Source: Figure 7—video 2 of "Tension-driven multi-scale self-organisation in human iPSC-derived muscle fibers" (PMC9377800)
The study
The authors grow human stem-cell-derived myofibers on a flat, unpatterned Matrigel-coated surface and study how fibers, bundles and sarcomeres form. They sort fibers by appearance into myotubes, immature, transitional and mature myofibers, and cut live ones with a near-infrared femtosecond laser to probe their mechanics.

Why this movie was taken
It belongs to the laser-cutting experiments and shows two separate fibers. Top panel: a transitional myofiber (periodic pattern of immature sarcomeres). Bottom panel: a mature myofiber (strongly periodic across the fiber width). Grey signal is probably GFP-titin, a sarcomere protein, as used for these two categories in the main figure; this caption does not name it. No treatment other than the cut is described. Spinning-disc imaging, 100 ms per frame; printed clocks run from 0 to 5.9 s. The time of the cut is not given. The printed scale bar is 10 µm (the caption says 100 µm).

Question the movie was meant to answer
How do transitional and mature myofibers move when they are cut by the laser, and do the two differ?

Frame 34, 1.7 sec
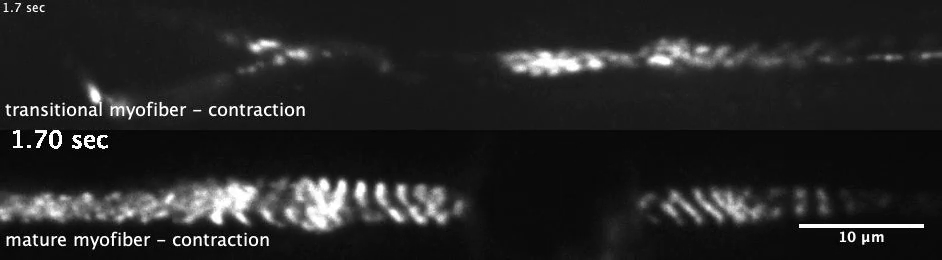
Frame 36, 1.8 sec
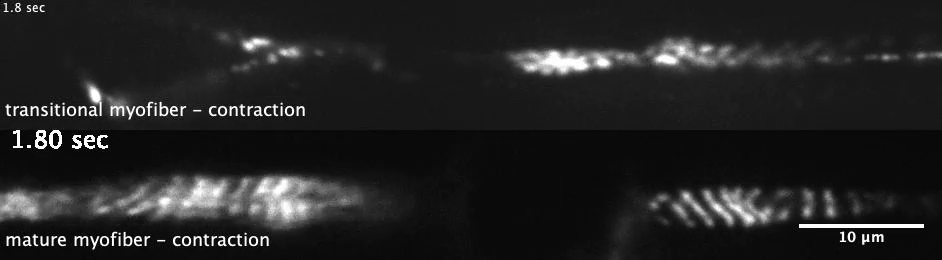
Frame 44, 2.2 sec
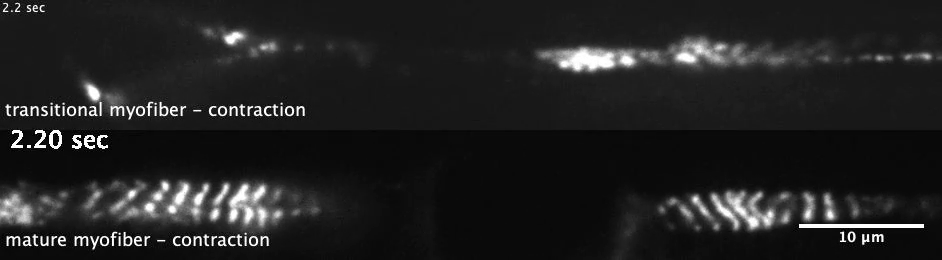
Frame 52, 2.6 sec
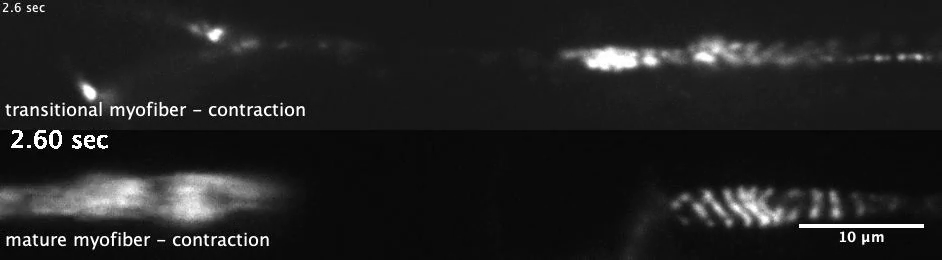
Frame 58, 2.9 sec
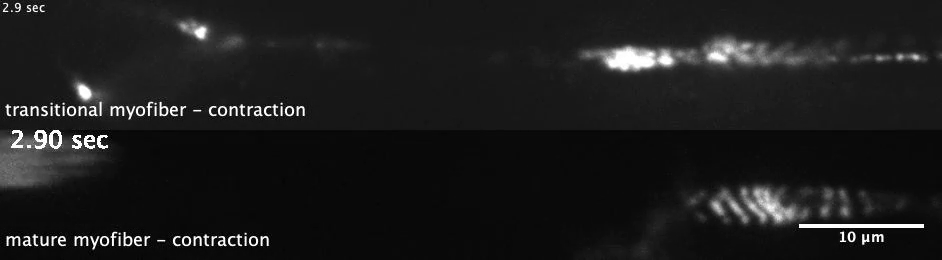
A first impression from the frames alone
Both mature stumps restart in the same 0.1 s, and trailing material vanishes at the second restart. Seen: after slowing, both stumps jump apart again at 1.8 s and at 2.5 s. By the notes, faint material ahead of the stumps is lost at 2.5 s. The cut and the two restarts are spaced about 0.8 and 0.7 s apart. Inference: two separated stumps can restart together only through a shared link, a shared signal or an outside event. A dim residual membrane or cortex bridge that breaks in steps is one possibility, and a repeating contraction that reaches both stumps is another. Near-even spacing would also fit repeated laser pulses, and three times are too few to show a rhythm.

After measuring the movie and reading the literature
Cut muscle ends jump apart again together
After a laser cuts a lab-grown muscle fiber, its two separated ends slow and then lurch apart again in the same tenth of a second, jerks the authors already mark as contractions; whether a contraction or a giving-way leftover strand times them cannot be settled here.

When a mature human myofiber is cut, its stumps recoil, slow, and lurch outward again. The reader is right that both stumps do so together. At 1.8 s a right-stump point goes from 2.0 to 8.7 px/frame and a left-stump point from 4.7 to 24.8, both after a small rise one frame earlier. At 2.5 s the right stump jumps while the left blurs in the same frame and clearly moves in the next. A third joint kick at 2.8 s removes the apparent rhythm. The vanishing material is on the left only.

Two-sided restarts occur in 3 of 6 line-cut fibers: both in this movie, chosen by the authors as contraction examples, and 1 of 4 in Figure 7-video 1. None occurs in 3 point-cut fibers, which are weak controls. Coincidence by chance is 0.06-0.09 per fiber. In the transitional fiber a left bead may lead the right stump by 0.1-0.2 s.

The cause is untested, because the movies carry no calcium, membrane or actin label and no laser log. Laser re-firing is unlikely: no flash accompanies either restart.

A surviving strand is a real possibility in this preparation. In the video 1 mature fiber, two beads hang almost still in the gap, then fly apart as both stumps accelerate, although no strand is visible. That is 1 of 6 fibers.

The motion profile does not extend this to the fiber in question. In video 1 the left stump's extra motion is concentrated at the tip (far/near 0.28, then 0.12). In the main mature fiber the right stump moves almost as one piece (0.84 at 1.8 s), and the first hint of motion is larger far from the wound. The transitional fiber lies between. This favours a pull from outside the field over a break at the tip, though a long elastic fiber outside the field could mimic it, and the video 1 right stump shows no tip gradient.

I therefore put contraction outside the field first (about 45%), link failure second (about 35%) and a pull by neighbouring cells third (about 15%). Contraction is supported by the rise of such jerks with fiber maturity and by strong shortening at the cut; it leaves the shared timing of two severed stumps unexplained, and left sarcomeres in view do not shorten further at 1.8 s.

The paper already prints this kymograph, marks both jerks and calls them contractions, in line with laser-triggered contraction in fly muscle. What remains new is detail: the two-sided timing, the third kick and the bead strand.

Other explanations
1. Residual link or anchor failing in steps: about 35%. For: common timing; a near-direct example in 1 of 6 line-cut fibers (video 1 mature), where two beads hang almost still in the gap from 1.7 to 2.5 s, then fly apart as both stumps accelerate; the strand there is itself invisible (strand minus flank -1.2 to +1.0 grey level from 1.7 to 2.5 s), so an empty gap excludes nothing. Against: in that fiber the extra motion of the left stump is concentrated at the tip (far/near 0.28, then 0.12), unlike the main mature fiber (0.84); the transitional fiber is between (0.56-0.60). The right stump of the video 1 fiber does not show a tip gradient (about 2.0, tip matches poor), so the signature rests on one stump. No strand is seen in the main movie; a link would have to span tens of um by 2.8 s; a long compliant fiber outside the field could make a release look uniform, which keeps this alive.

2. Pull or disturbance from neighbouring cells: about 15%. Dim cut edges taller than the fiber show other material was cut too.

3. Repeated laser pulses: about 3%. No flash; Methods describe a line scan at 300 um/s.

4. Drift, dropped frames or focus alone: about 2%.

Contraction and link failure may also act together.

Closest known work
Nearest, opened: PMC9377800 (source). Same fiber, same two jerks, attributed to active contraction; what is left as new is the measured two-sided timing, the third kick, the along-stump profile, and the bead strand in the video 1 fiber.

PMC5399620 (Weitkunat 2017), opened at the laser passages: laser lesions in fly abdominal muscle raise calcium and trigger contraction; nano-lesions bring fiber ends together, and fully severed younger myotubes recoil. Same: laser-triggered contraction and recoil. Differs: no repeated two-sided restart of severed stumps in the passages read.

Abstract or opening only, not opened: PMC7405647 (cutting chromosome tethers uncouples movements; analogy only) and PMC4559901 (stress-fiber retraction after nanosurgery).

Seven searches found no paper on simultaneous stepwise restarts of severed muscle stumps; titles and abstracts only.

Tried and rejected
Bridge search in the main gap: none seen, but the same test misses the strand implied by the beads in video 1, so the null does not count. Rhythm: rejected by the third kick. Laser re-firing: no flash. Tip-first release in the main mature fiber: tested in a check and not found. My first version rated link failure at 55%; the profile test and the rise of jerks with maturity lowered it. Right-stump Fourier spacing (1.70 to 1.38 um at 1.9 s) was not used: poor peak quality and in conflict with about 4% shortening from the displacement gradient; taken at face value it would favour contraction. In the transitional fiber a left bead begins to speed up at 3.4-3.5 s, up to 0.1-0.2 s before the main right-hand rise at 3.6 s, so exact simultaneity is not shown there. Left patch matching across blurred frames was unreliable. The line near x=498 at 2.6 s is too faint. A check failed and was redone in a check.

